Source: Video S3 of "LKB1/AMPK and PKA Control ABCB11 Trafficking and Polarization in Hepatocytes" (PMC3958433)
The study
The authors culture primary hepatocytes from control mice and from mice lacking the kinase LKB1 in the liver, between layers of collagen, and ask whether LKB1 has a role in the trafficking of ABCB11, the bile acid transporter of the canalicular (apical, bile-facing) membrane. They use photobleaching and tracking of intracellular particles in live cells.

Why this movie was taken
It is the untreated control (wild-type littermate) example for the particle tracking. Cells were transduced with adenovirus carrying ABCB11-YFP, the only marker shown (greyscale; brighter means more tagged transporter), and imaged 5 days later by high-speed spinning disk confocal microscopy at 37°C. Gain was set extremely high to make intracellular vesicles visible, so the canalicular signal is saturated. Single panel; each frame is a maximal projection. Playback is 10× real time; the frame interval is not stated and no clock is printed. Scale bar 10 µm.

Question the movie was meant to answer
How, if at all, do ABCB11-YFP-containing vesicles move inside control hepatocytes: how fast, how far and in which directions?

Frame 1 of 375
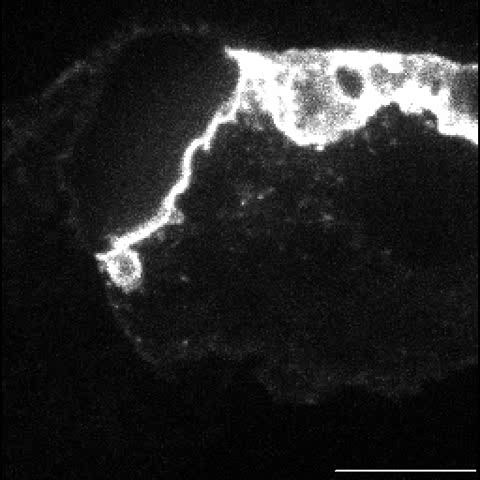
Hepatocytes are polarized so that they can secrete bile: neighbours seal off a shared apical lumen, the canaliculus, and ABCB11 in its membrane uses ATP to pump bile salts into it. Pumping capacity depends on how many transporters sit in that membrane. From other work, ABCB11 cycles continuously between the canaliculus and a Rab11-positive subapical compartment, and disturbing actin or microtubules blocks this traffic (PMC7924332). This movie asks how those carriers move in a normal cell, the baseline for cells lacking LKB1.

The large wild-type cell is well polarized five days after transduction. ABCB11-YFP is concentrated along a narrow, winding stretch of canalicular membrane, which opens into a broad lumen several micrometres deep whose mottled interior probably reflects folded apical membrane seen in projection. Across the narrow stretch lies a smooth, vesicle-free oval about 15 µm long; it may be an expanded part of the shared lumen or a neighbour making little tagged ABCB11. A ring about 2.5 µm across at the far end may be a lumen branch or a large apical vacuole. The outer cell border carries only faint signal, so little transporter appears to be basolateral, though saturation hides the true ratio.

Inside the large cell, dim puncta and a few short, elongated structures lie beneath the canaliculus and deeper in the cytoplasm, probably ABCB11 carriers or endosomes. The round, puncta-free area about 9 µm across beside them is probably the nucleus. One frame cannot show which puncta move.

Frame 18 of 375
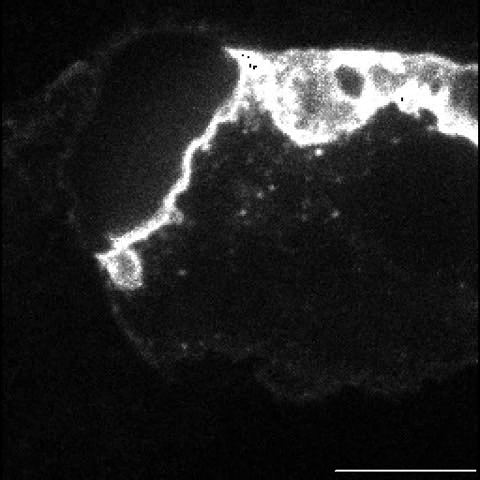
Most visible ABCB11 carriers stay local over this interval, jostling by well under a micrometre rather than running across the cell, which suggests they are tethered or confined by cytoskeleton. The clearest event is at the broad lumen. A bright ABCB11-YFP punctum sits against the apical membrane, shifts slightly back and forth, and by frame 18 lies about half a micrometre inside the cell with a dark gap behind it. It remains bright and discrete, so it has not fused. It could be a newly released endocytic carrier or a recycling endosome that was docked and has let go; the separation alone cannot tell these apart, and it may yet return.

Deeper in the cytoplasm, puncta keep roughly their neighbourhoods, with net shifts of about 0.3-0.7 µm in different directions. The short elongated structure now looks like separate puncta, so it may have been a row of vesicles or a tubule that broke up. The canaliculus holds its shape, so these movements are not whole-cell drift.

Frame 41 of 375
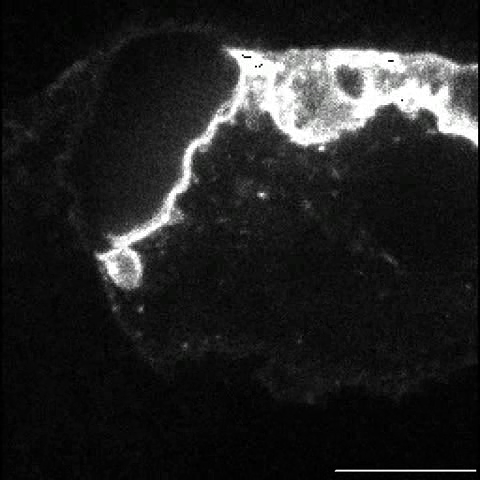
ABCB11 carriers now show two behaviours in this cell: local, tethered-looking movement and a probable fast run. The bright carrier beside the broad lumen drifts to about 0.7 µm from the apical membrane, turns back between frames 26 and 33 and ends against it, still bright and discrete. Its return favours a carrier held loosely near the membrane, perhaps by actin, over one that had just left by endocytosis.

The run follows the rim of the nucleus. A streak more than 1 µm long appears at frame 36, a compact spot lies about 3 µm farther along at frame 38, and a second streak another 1.8 µm on at frame 41. Similar brightness and one curved path favour a single carrier, smeared by microtubule-motor travel and heading from the far side of the nucleus toward the subapical puncta. Each acquired picture is held for two or three frames, so each step fell between two successive acquisitions.

On the narrow canaliculus, a small bump opens into a hook-like loop by frames 31-37, perhaps membrane or a tubule bending into the cytoplasm. Elsewhere, a pair of puncta closes into one brighter spot, by fusion, overlap or loss of one from focus, and another punctum drifts about 1 µm before fading after frame 32.

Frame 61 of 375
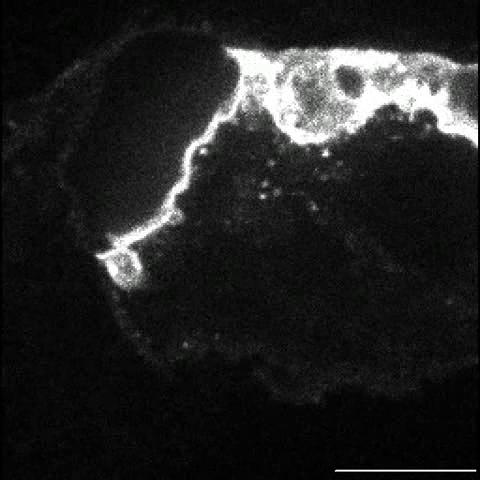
An ABCB11 carrier apparently leaves the apical side here and runs into the cell. At frame 53 a bump stands on the edge of the broad lumen; by frame 56 it is a streak more than 1 µm long pointing inward, by 58 an elongated spot lies about 2 µm deeper on that course, and by 61 a compact punctum sits beside the older subapical pair. This fits retrieval from the apical membrane followed by microtubule-driven transport, although a carrier first seen as it passed beside the lumen would look similar. It also accounts for part of the gathering of puncta there.

The carrier on the nuclear rim pauses from frame 43 to 47; a spot then lies about 2.4 µm farther along at 48. If it is one carrier, it has covered some 7 µm in the same direction, toward the subapical region.

The bright carrier stays against the broad lumen through about frame 54, then by 61 lies about half a micrometre inside the cell, a second departure without visible fusion that strengthens the case for a loose tether. On the narrow canaliculus, the hook is replaced by a discrete punctum, clearly separate by frame 57, so it may have come from a membrane-connected structure. The single deep spot resolves into a pair by frame 48, so the earlier change was probably overlap, not fusion.

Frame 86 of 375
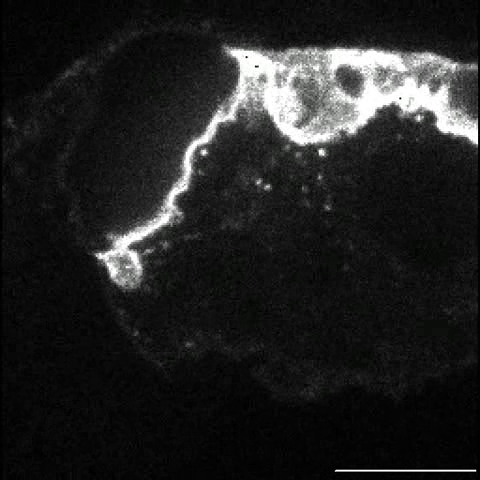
Most ABCB11 carriers still look tethered, but a few now shift position within the subapical region. The bright carrier by the broad lumen backs off to about 0.9 µm from the edge at frames 68-72, then returns to roughly 0.6 µm, with no visible fusion. Such reversible retreat fits a reserve held loosely near the apical membrane, probably by actin. The punctum beside the narrow canaliculus barely moves.

Deeper in, a pair of puncta swings from nearly upright to oblique between frames 73 and 78 yet stays about 1 µm apart or less. They may share an endosome or track, though one may have been replaced by a neighbour. Another carrier moves roughly 1 µm sideways from frame 73 to 86, neither toward nor away from the lumen. Another punctum brightens in a pocket of the lumen by frame 78 and persists, by arrival or refocusing.

At frame 86, faint spots line up for about 4 µm from the ring-shaped lumen into the cytoplasm. This suggests a microtubule track or thin tubule, but gives no direction.

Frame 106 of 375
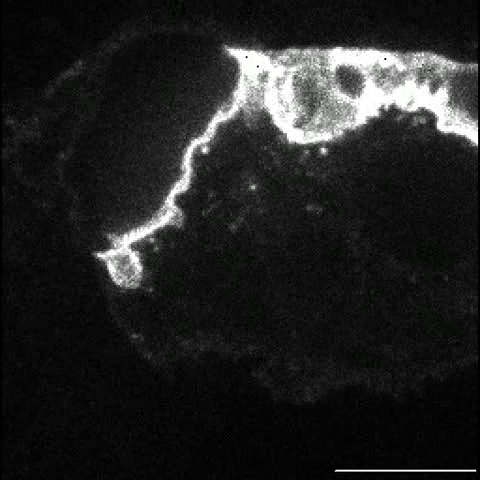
An ABCB11 carrier travels from the subapical region toward bile-facing membrane, the clearest run so far. The subapical pair closes into one elongated spot by frame 88, then stretches apart at 91. One partner stays while the other appears successively nearer the narrow canaliculus at frames 93, 96, 98 and 101. It takes three steps of 1.6-1.9 µm between successive pictures, slows to about 0.5 µm, and stops almost touching the canalicular membrane. The even spacing along one gently curved path, with the first spot elongated along it, makes a single carrier of about 5.8 µm travel much likelier than unrelated puncta, and fits microtubule-motor transport. The pair had therefore touched or overlapped, not fused for good. Delivery into the membrane is not resolved. Faint oblique streaks along much the same path at frame 106 suggest a shared track.

The remaining partner wanders less than a micrometre, and both bright juxta-apical carriers stay parked, so tethered and mobile carriers coexist. The puncta gathered below the broad lumen thin out by frame 106, indicating a transient cluster, though some may have left focus.

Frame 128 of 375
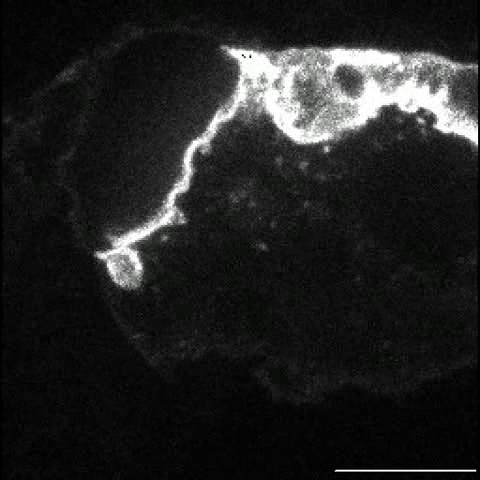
An ABCB11 carrier moves off the apical edge here, a second candidate for retrieval. A bulge on the broad lumen's edge gives way to a punctum close beside it by frames 108-112, which then moves steadily inward, about 1.4 µm by frame 121, and brightens before parking about 2 µm below the membrane. It emerges near the site of the run at frame 53, so this stretch of membrane may be a recurrent exit site, though a carrier rising into focus while moving past would look similar.

The long-parked bright carrier approaches to about 0.2 µm of the membrane at frame 111 and is back at roughly 0.6 µm by 121, again without visible fusion. The punctum beside the narrow canaliculus stays discrete through frame 125, then dims and joins the membrane as a diffuse hook by 128, so it may be docking; saturation hides any insertion.

Deeper in, the former partner's site dims into a diffuse group at frames 113-117, brightens at 118-124 and dims again, so vesicles are probably clustering or crossing the focal plane. A streak about 1 µm long, seen only at frames 118-120, suggests a brief fast movement parallel to the lumen. No long run toward the canaliculus is clear here.

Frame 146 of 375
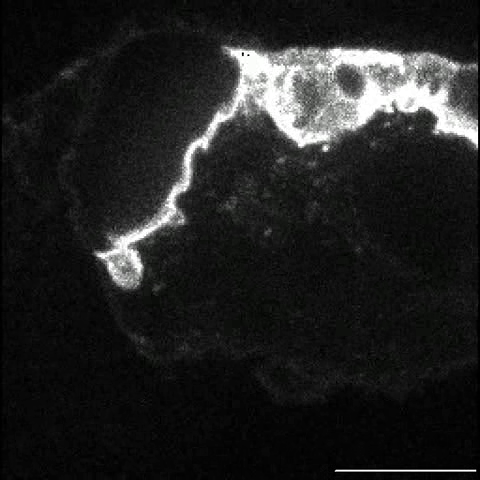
ABCB11 carriers meet the apical membrane at two places here, the best candidates so far for docking. In the lumen's far pocket, a bright punctum sits still through frame 140, stretches at 141, and by 143 a spot about 1.5 µm away touches the opposite wall of the pocket; by 146 only a bright patch of wall remains. On the narrow canaliculus, the hook-like signal left by the parked punctum shrinks into a small bump continuous with the membrane by frame 140. Both fit a carrier joining the membrane, but saturation prevents telling insertion from close docking.

The bright carrier beside the broad lumen dims from frame 131, is nearly lost by 137, and returns brightly at almost the same place by 143. It probably left the focal range and came back, though another vesicle could have taken the site. The adjacent apical membrane draws into a small point by frame 140 that persists, perhaps pulled by actin or marking a budding tubule.

A carrier deep in the cytoplasm advances toward the broad lumen in small steps: still through frame 134, about half a micrometre by 137, a pause, then a little more, roughly 1 µm in all. This fits short motor-driven moves between tethered pauses.

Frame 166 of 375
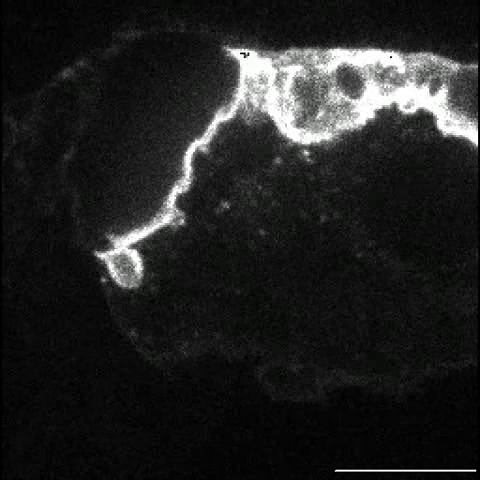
ABCB11 carriers just below the broad lumen turn over here, with signs of both delivery and retrieval. The bright carrier beside the lumen persists through frame 152, then dims while its centre moves from about 0.6 to 0.2 µm from the membrane by 158-161, and is gone by 163. Disappearing at the membrane is what docking and insertion would look like, but loss of focus cannot be excluded and no rise in membrane signal could be seen through saturation.

Meanwhile the nearby membrane point disappears by frame 156, leaving a smooth apical edge, as small puncta appear directly beneath it. By frames 163-166 a brighter, double spot lies there, nearly 1 µm inside the cell. This order would fit an apical tubule pinching off a carrier, an endocytic event, but the bright carrier sliding about 1.4 µm sideways would look similar.

Puncta in the lumen's far pocket also fade by frame 153 as a tongue of apical membrane shifts beside them, without resolvable fusion. Deeper in, the stepping carrier stops advancing, shifts sideways about 0.4 µm and dims, so its earlier progress was not sustained.

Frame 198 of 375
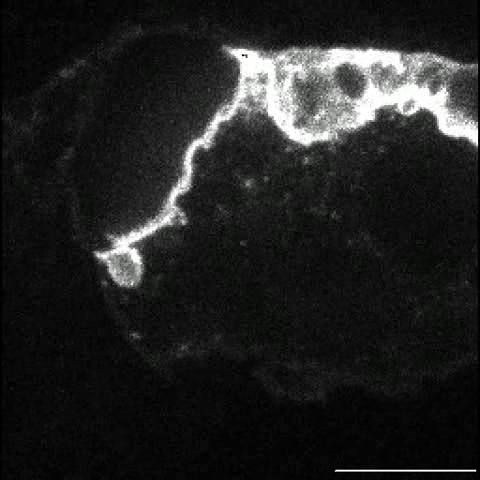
An ABCB11 carrier runs away from the apical side, so traffic in this cell is not one-way. A punctum that had stayed within about half a micrometre of one place 1.5-2 µm below the broad lumen since about frame 121 is still there at frame 171. At 173 it lies about 1.4 µm deeper with a tail pointing back toward the lumen, and by 176 it is another 0.9 µm along the same oblique line, elongated in that direction. Three successive pictures on one line make a single microtubule-driven carrier likely. By frame 181 a compact spot is parked nearby, half a micrometre or so away, and barely moves through 198. An older punctum closer to the narrow canaliculus vanishes by 181, by merging or leaving focus.

Deeper still, another punctum steps about 1.4 µm away from the lumen by frame 171, then parks, drifting under half a micrometre. Run-then-park behaviour therefore occurs away from the lumen as well as toward the canaliculus.

Beneath the lumen, the double spot loosens and fades by frame 182, yet a punctum is back near that site from about frame 185. This fits a recurrent tethering site or recycling endosome, but does not settle whether it arose by endocytosis.

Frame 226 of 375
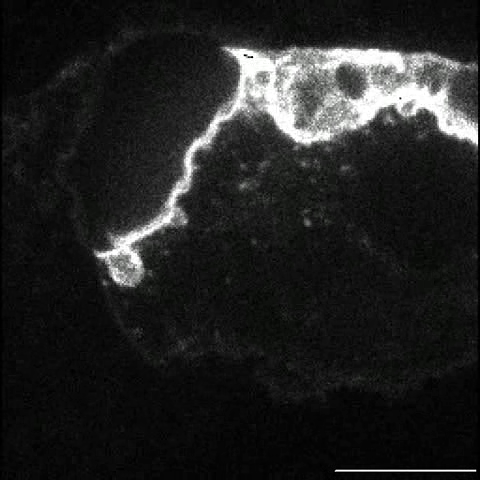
ABCB11 carriers may reverse direction along one track here. The bright punctum between the two canalicular regions is replaced by frame 203 by a spot about 1.4 µm away, farther from the broad lumen, with a faint trail stretching back toward the lumen on the same oblique line. The spot stays there for most of the interval, stretches along that line again at frame 221, and by frame 226 sits almost back at the starting point. This fits a microtubule with opposing motors, though successive carriers or a tubule could mimic it.

Near the puncta-poor area, two faint puncta give way to one bright spot by frames 212-217, which shifts sideways and resolves into a pair by 226, favouring clustering over fusion. Beneath the lumen, a punctum apparently jumps about 1.4 µm parallel to the membrane between frames 217 and 221, then parks. Another, deeper, creeps only 0.7 µm throughout. Subapical puncta gather again by frames 221-226, without visible delivery.

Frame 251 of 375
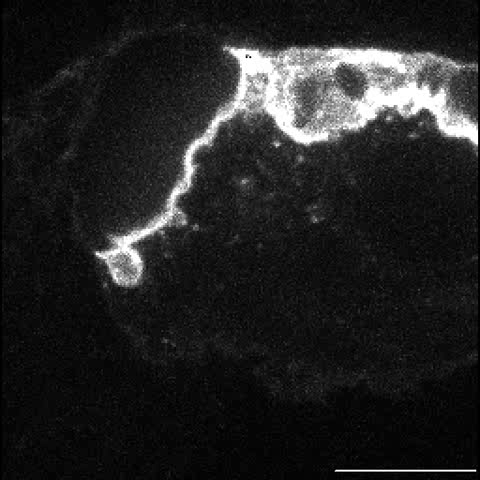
ABCB11 carriers deep in this cell make a short, reversible excursion rather than a lasting run. The tight pair near the nucleus becomes one compact bright spot that shifts toward the broad lumen by about 1.3 µm between frames 228 and 237, stays there through 245, then loosens into several puncta by 247. By 251 its brightest part lies nearly 1 µm back. Repeated tightening and loosening favours a vesicle cluster or endosome over completed fusion, and the reversal would fit opposing motors or loose tethering.

Closer to the lumen, a punctum distinct by frame 238, about 1 µm from the apical membrane, backs off to roughly 1.6 µm by 245 and returns to about 1 µm, bright, by 251, without visible delivery. At frame 247, faint signal joins it to the spot between the two canalicular regions, about 3 µm away. This supports the shared oblique track suggested earlier, though a tubule is possible. Other subapical puncta thin out, and one stays close to the narrow canaliculus from about frame 236; focus changes could contribute.

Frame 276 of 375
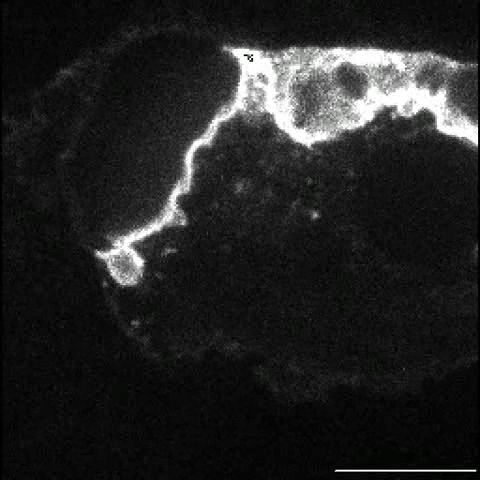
An ABCB11 carrier apparently travels along the cell's outer border, so transport here is not confined to the subapical zone. A small punctum just inside the faint border far from the broad lumen shifts progressively through frames 251, 253 and 258 and ends about 2.6 µm away, roughly 2 µm closer to the ring-shaped lumen, then slows. This fits short motor-driven steps along cortical microtubules, but successive puncta could mimic it. It might be bound for the apical membrane; arrival is not seen.

The deep cluster tightens and loosens within about half a micrometre, so it has parked again. Beside the broad lumen, the carrier nearest the membrane closes in rather than staying put: its gap falls from about 1 µm at frame 253 to 0.6 µm at 263 and 0.4 µm by 268, where it dims against the apical edge and is no longer distinct by 272. That is what docking would look like, but no insertion is resolved. A small membrane point then appears about 2 µm along the lumen edge, perhaps a budding tubule. Near the ring-shaped lumen, a curved, 1 µm structure becomes clear by 276, perhaps a tubule or two vesicles.

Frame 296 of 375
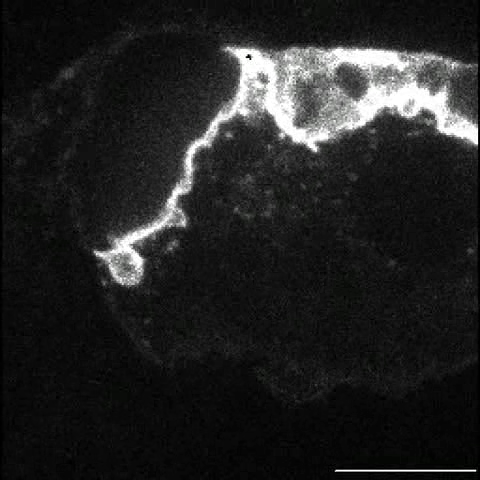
ABCB11 traffic quickens here, with contact at one apical site and a probable run toward another. The membrane point under the broad lumen lengthens by frame 279. At frame 283 the point is shorter, and a bright, separate punctum lies about 1.5 µm from its tip. By frame 286 that punctum is gone and bright signal bends from the point toward its former site. The point then stays as a stubby process through frame 296. A carrier could have docked onto an apical tubule, or the tubule could have shed a fragment and recaptured it. Because the process remains, full insertion is not shown.

The long-parked deep cluster holds its place through frame 290, then breaks up. At 291 a short streak lies about 1.7 µm away toward the narrow canaliculus, at 293 a spot lies another 1.4 µm on, and at 296 one lies 2.2 µm farther, about 5 µm in all. The consistent direction and step size fit a carrier drawn from the cluster along a microtubule, although the puncta are dim and could be different vesicles.

Near the ring-shaped lumen, the curved structure now looks like clustered puncta, favouring vesicles over a stable tubule. Along the outer border, a bright spot at frame 278 is followed at 281 by one about 2 µm nearer that lumen, which fades without a seen arrival.

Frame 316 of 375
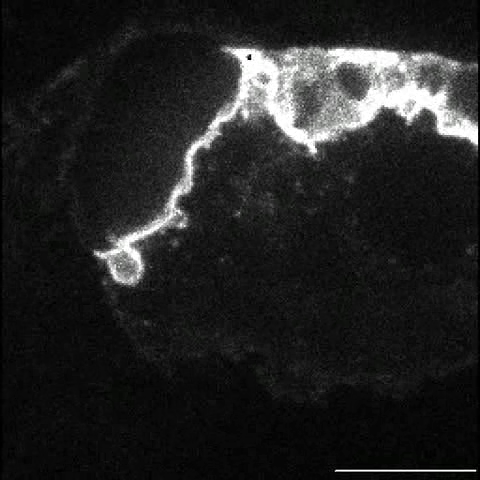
The apical process under the broad lumen is dynamic yet persistent, which weakens the case that the earlier contact led to carrier insertion. At frames 298-302 a dim punctum lies just beyond its tip; by 303-306 the process reaches that place and ends in a fainter bead. It then shortens and swings nearer to perpendicular to the membrane by frame 316. Actin or a microtubule motor could be tugging on an ABCB11-rich tubule that meets carriers near its tip, but neither scission nor fusion is resolved.

In the lumen's far pocket, puncta fade by about frame 309 as the apical edge there rearranges into a blunt finger. Carriers may have joined the membrane, though focus loss is possible and saturation hides insertion.

Near the ring-shaped lumen, clustered puncta give way to a streak about 2 µm long at frame 306, and by 308-311 a punctum sits about half a micrometre from that lumen's edge, where it stays to 315 before fading at 316. This fits a brief motor-driven run of roughly 2 µm that reaches the apical membrane's edge; another punctum reappears near the starting place. The scattered subapical puncta mostly flicker in place, so long-range transport remains the exception.

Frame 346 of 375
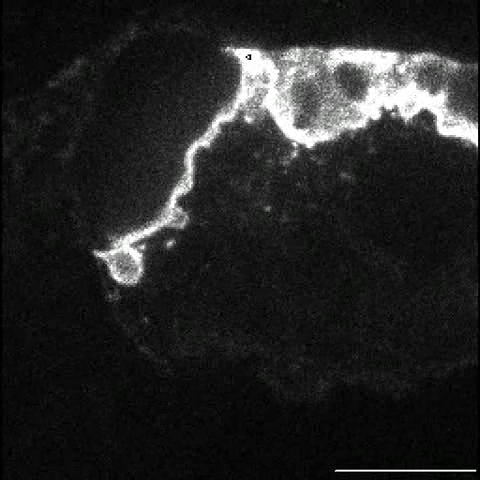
The apical process under the broad lumen behaves like an ABCB11-rich tubule that nearly sheds a carrier before disappearing from its site. It grows a beaded tip on a thin neck at frame 321 and shortens by 326. By 331 the tip is a bright punctum almost 1 µm from the membrane, joined only faintly. It looks like a process again at 336 and 341, so scission was either incomplete or followed by recapture.

By frame 346 only a low bump remains, while a short beaded string lies about 1 µm along the lumen, toward the narrow canaliculus. The tubule may have detached or shifted its base, but retraction beside a newly arrived carrier could look the same. Endocytosis and delivery remain unresolved.

Deeper carriers mostly park: two puncta move less than half a micrometre from frames 336 to 346. Another, near the ring-shaped lumen, brightens almost in place, by clustering or refocusing. No long run is clear.

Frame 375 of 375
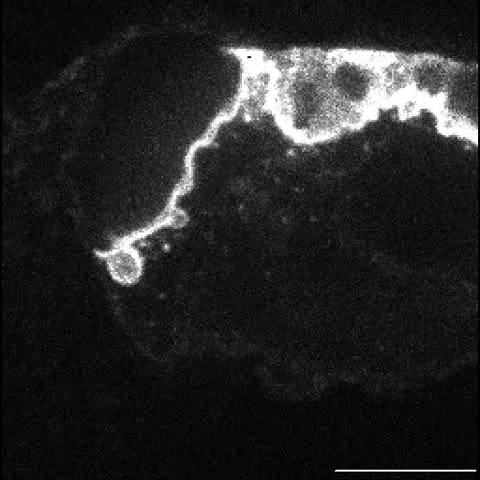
The ABCB11 carrier beneath the broad lumen settles back into tethered behaviour. The beaded string draws together near the apical membrane at frame 351, and from 353 a compact punctum stays within about half a micrometre of one place, its centre 0.6-0.8 µm from the apical edge. It does not visibly rejoin the membrane. The nearby membrane tip has smoothed, so the tubule may have released this carrier, though it may equally have been a separate carrier held beside the tubule.

Of the deeper puncta bright at frame 351, one is lost by 356, while two others dim but stay within roughly half a micrometre of their places through 375. This is parking with one departure or focus loss, not a general burst of movement. Near the ring-shaped lumen, a bright punctum shifts only about 0.4 µm.

Across the movie, mostly confined carriers with occasional runs of roughly 2-7 µm, toward and away from apical membrane, suggest a tethered pool intermittently drawn on by motors. Several carriers fade on reaching the membrane, but insertion is never resolved.

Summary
Hepatocytes secrete bile salts by placing ABCB11 in the canalicular membrane, and carriers in the cytoplasm can hold more transporter in reserve. The large wild-type cell stays polarized throughout: ABCB11-YFP marks the canalicular membrane strongly, and the outer border remains faint. Times are frame numbers; each acquired picture is held for two or three frames, so the 375 frames contain 150 pictures.

Most carriers jostle within about a micrometre. One lies near the broad lumen through most of frames 1-158, retreating and returning several times before fading at the membrane, although it may have been replaced around frame 137. Others run: around the nucleus toward the subapical region (36-50), inward from the broad lumen (53-61, 108-121, 171-177), toward the narrow canaliculus (91-101, probably 290-297), out and probably back along one line (198-226), and along the outer border (251-262). Carriers close on apical membrane and fade there at several places (126-140, 140-146, 153-163, 256-272, 306-316). From 276 to 346 an apical process lengthens, beads and shortens, and a punctum settles near its former site by 375.

The pattern suggests tethered carriers occasionally moved by motors, probably along microtubules. Neither cytoskeleton nor membrane insertion was visible.

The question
The movie answers this largely. ABCB11-YFP carriers move, but most stay local: the typical shift between pictures is about 0.2 µm, and roughly two thirds of the puncta that could be followed for five or more pictures stayed within 1 µm of where they started. The exceptions are runs of about 2-7 µm. The clearest covers 5.8 µm toward the narrow canaliculus in even steps of 1.6-1.9 µm per picture (91-101); the longest, around the nucleus, covers about 7 µm with a pause (36-50) if it is one carrier. Runs go both ways: toward apical membrane (91-101, 290-297, 306-311), away from it (53-61, 171-177), back and forth (198-226), and along the nucleus or outer border (36-50, 251-262). Fast steps are about 1.4-3 µm per picture. The interval is not stated; if the file plays at the usual 25 frames per second, at 10× real time, pictures are about 1 s apart and runs reach roughly 1.4-3 µm/s. Faint puncta, focus changes and projection make some identities uncertain, and this is one field without the LKB1-deficient comparison.

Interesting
1. Carriers seem to leave the same stretch of the broad lumen's edge twice (53-61 and 106-121), and the second then parks about 2 µm inside until a carrier at its place runs deeper at 171. This could be a retrieval site feeding a subapical holding zone. I am fairly sure of the movements, less that they begin in the membrane. Photoactivating ABCB11 in the canaliculus would show whether transporter leaves there.

2. The broad lumen extends an ABCB11-rich process that beads and shortens (276-346), and on the narrow canaliculus a bump opens into a hook, gives way to a discrete punctum (57-125), and becomes a bump again by 140. Both may be tubules that exchange with carriers reversibly. I am fairly sure of the shape changes, unsure of their function. Dynamin or actin inhibition would test scission and pulling; Rab11 and myosin Vb markers with volumetric imaging would show what holds the carriers.

3. A loop about 1 µm wide on the narrow canaliculus persists throughout and looks more like a small ring by 375, while the larger ring at its end becomes smoother and rounder. Both may be lumen branches or apical vacuoles being remodelled. I am fairly sure of the shapes, less of their cause, and falling saturation makes rings easier to see. A secreted fluorescent bile-salt analogue and electron microscopy would test whether they connect to the lumen.

